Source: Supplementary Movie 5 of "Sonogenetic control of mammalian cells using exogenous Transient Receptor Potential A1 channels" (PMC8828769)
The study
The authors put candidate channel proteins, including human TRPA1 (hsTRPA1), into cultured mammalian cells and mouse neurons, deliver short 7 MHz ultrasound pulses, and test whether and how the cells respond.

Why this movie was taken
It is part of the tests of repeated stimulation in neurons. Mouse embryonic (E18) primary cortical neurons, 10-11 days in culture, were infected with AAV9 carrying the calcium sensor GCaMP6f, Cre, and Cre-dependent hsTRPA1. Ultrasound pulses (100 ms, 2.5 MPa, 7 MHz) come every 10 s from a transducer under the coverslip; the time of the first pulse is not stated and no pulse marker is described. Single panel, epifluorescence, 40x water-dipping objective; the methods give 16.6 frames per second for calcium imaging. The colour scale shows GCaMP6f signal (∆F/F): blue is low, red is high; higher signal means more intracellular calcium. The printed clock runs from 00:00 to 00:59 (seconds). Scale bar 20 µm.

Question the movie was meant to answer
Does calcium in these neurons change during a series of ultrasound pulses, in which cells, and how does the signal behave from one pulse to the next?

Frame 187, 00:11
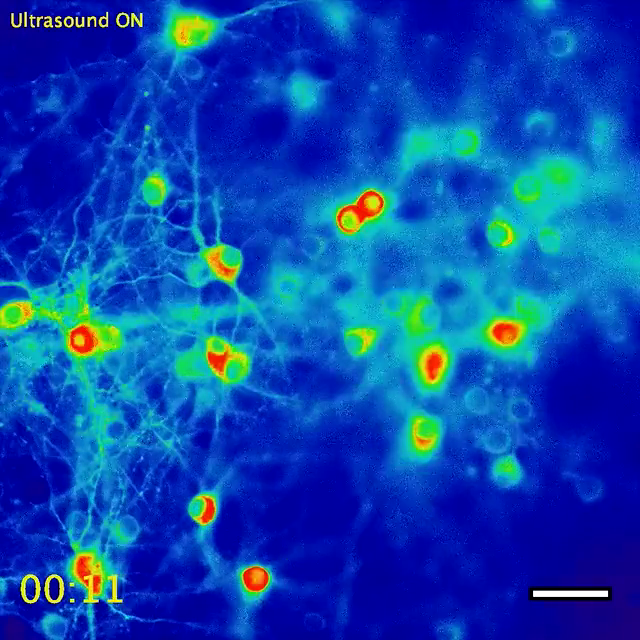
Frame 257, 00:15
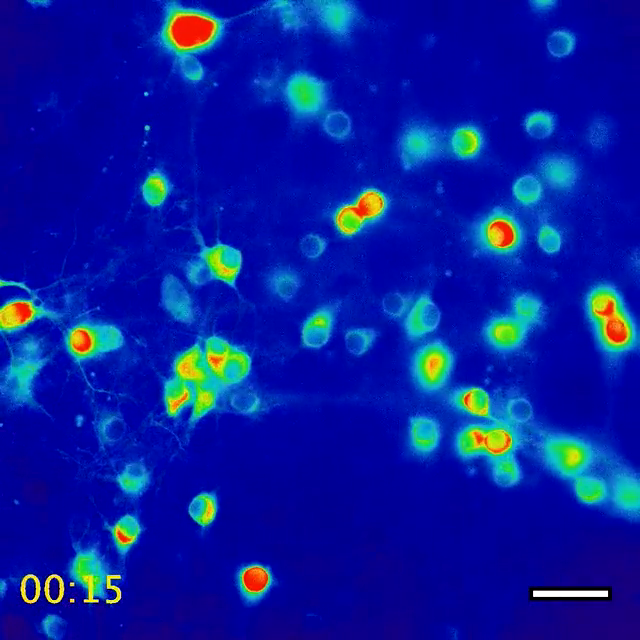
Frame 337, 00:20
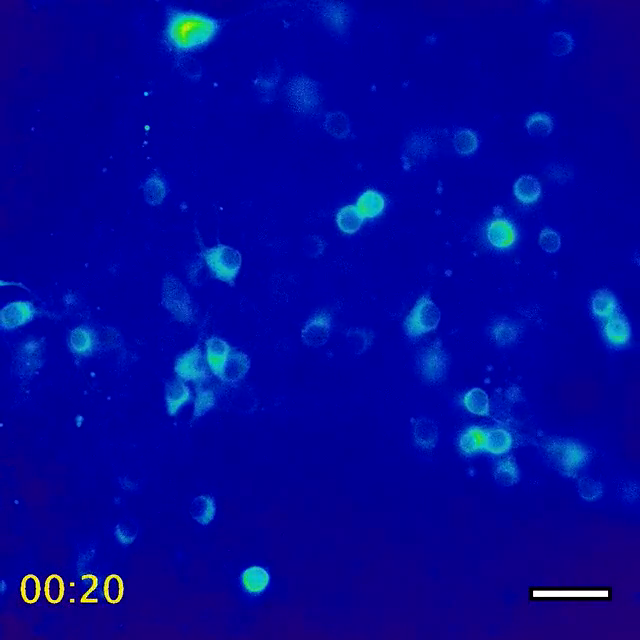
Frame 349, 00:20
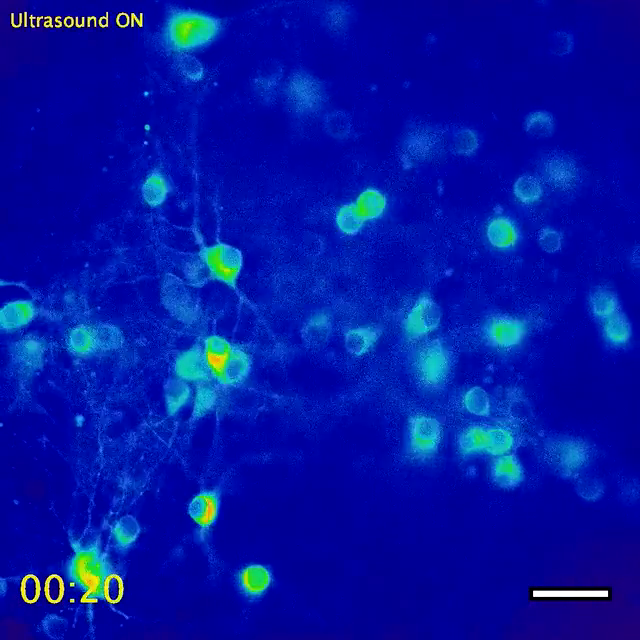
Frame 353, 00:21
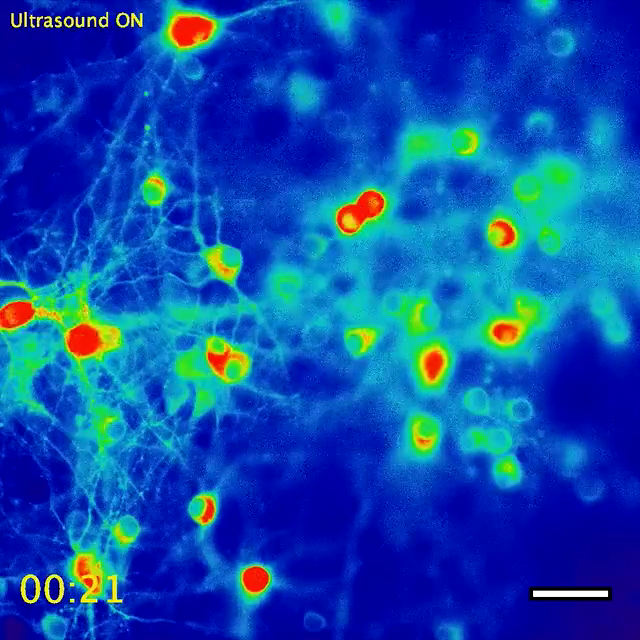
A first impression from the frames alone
A neurite strip seems to join the late right-edge pair to the late lower-right bundle and fills with them. The notes treat the right-edge pair and the lower-right bundle as two places that happen to be late. In the close-ups at frames 229 and 542, a band runs from the pair down the side of the dark gap into the bundle, and fainter traces show at 400 and 913. It is not defined at 187, 353, 519 or 867, when the main burst has started but the pair is still low. Shared timing along a continuous process suggests one wired subnetwork. That would favour relay over several unrelated cells all having slow TRPA1 gating. The strip is out of focus, so its continuity is inferred.

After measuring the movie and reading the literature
A late-firing corner repeats at every ultrasound pulse
After each of five ultrasound pulses, one corner of a single nerve-cell culture, including two cells, a bundle and a blurry strip of fibres between them, lights up roughly half a second after the rest; whether it is relayed through the network or simply slower to respond was not tested.

The cause is untested: no blocker, lesion or focal stack exists for this field. What follows is one strip in one field, over five pulses.

Ultrasound makes this culture fire as a network at each pulse. The first reader saw two right-edge cells, a lower-right bundle and a blurry strip between them all brighten late, and proposed that the strip wires them into one relay subnetwork.

The observation holds in 5 of 5 pulses. The strip is absent at 187, 353, 519 and 867, clear at 229 and 541, and faint at 399 and 913. It is a ridge about 19 um long whose crest holds flat far from the pair while the gap beside it stays dark, so it is not halo. It rises about 0.6 s after the main burst; the pair comes at 0.43-0.49 s and the bundle at 0.5-0.7 s, while neuropil sampled outside the corner is on time. Half-rise maps show the same late corner in all five bursts.

The interpretation holds only in part. For relay: 11 of 12 late regions vary less relative to the main burst than to the pulse, and strip and main burst still covary when timed from the earliest cell (r=0.82). Against: one late cell is not locked to the main burst; lag is longest at pulse 1 in most regions; a proportional slowing of all responses is not excluded (additive model better in 11 of 12 with one pulse estimate, 8 of 12 with the other); lags of 0.3-1.0 s are long for short distances; and another ultrasound study found little effect of synaptic blockers (PMC8789820). The source's TTX experiment partly blocked responses but cannot separate relay from spike-driven calcium in directly gated cells.

The strip as the link is not shown. Its rows rise within one sampling step. Without pulse 1 its lag follows the bundle soma (r=0.95) and lower pair cell (0.66) but not the upper one (-0.40). A cell beside the bundle fires before both pair cells in 5 of 5 pulses. "One late corner that includes the strip" is as far as the data go.

Movie 3, another TRPA1 field, lacks such a corner (0.2% of timed pixels beyond 0.4 s, against 6.0% here), so generality is 0 of 1. The source plots an average (Fig 4e) and pooled latencies whose tail overlaps these (Fig S8f). Ordered delayed recruitment is well known in cultured networks, nearest PMC4154651. The modest new point is that some late latencies in ultrasound assays could be circuit delay; AP5/CNQX on the same field would decide.

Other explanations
1. Slow direct gating in a local patch (lower expression, higher threshold or lower local pressure), about 28%. For: PMC8789820 found ultrasound responses little changed by AP5+CNQX, with about 200 ms intrinsic delay; source Fig S8d shows longer latency at lower pressure; proportional stretch survives with marker timing. Against: 11 of 12 late ROIs are tighter to the main burst than to the pulse.
2. Strip is halo of the saturated pair, below 5%. Against: non-decaying crest and dark gap. Close to the pair (y<380) halo does contribute.
3. Strip is general neuropil blur rising with the main burst, below 3%: late in 5/5 pulses.
4. Display effects, about 5%: clipping delays apparent onset of dim regions and saturation advances the pair, so the 0.1-0.2 s pair-before-strip order is unsafe although it is seen in 5/5 for the upper cell. It cannot give 0.6 s, since similarly dim on-time neuropil (upper right edge, peak 167) lags +0.01 s.
5. Glial or diffusible spread, a few per cent; untested.

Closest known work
Nearest: PMC4154651 (opened, passages): calcium imaging of clustered neuronal cultures; groups joined by visible filaments ignite in sequence within bursts. Same: ordered, delayed activation of joined groups. Differs: spontaneous, larger clusters, no ultrasound or TRPA1.
PMC5567348 (opened, passages): electrical stimulation evokes stereotyped network-burst orders. Differs: electrodes, no neurite strip.
PMC6554329 (opened, passages): network inhomogeneity governs burst routes. Differs: spontaneous, MEA.
PMC8789820 (opened, passages): ultrasound calcium responses not needing synaptic transmission; main counter-evidence. Differs: endogenous channels, other settings.
Left as new: one example, in one field, of a repeatable late subdomain within an ultrasound-evoked TRPA1 burst. No such report was seen among the search hits, most read only as titles and openings.

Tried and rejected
Pair halo (rejected: crest does not decay, gap dark). Strip as main-burst neuropil (rejected: late 5/5). Conduction direction along the strip (unresolved: at most 0.07 s). Pair as source of the bundle signal (not supported: cell 590,497 is earlier than both pair cells in 5/5). Spontaneous burst in this field as a test without ultrasound (none: pre-pulse field mean 31.4-33.7). Late domain in other fields (absent in Movie 3, untestable in Movie 4). Pulse time: image-change proxy 173, 341, 505, 677, 849 versus marker 173, 341, 505, 679, 851; both used, and the additive-versus-proportional result depends on the choice (11 versus 8 of 12). An ROI at (215,405), mean lag 0.12 s, also failed to follow main-burst latency (r=-0.21); it lies outside the late corner.

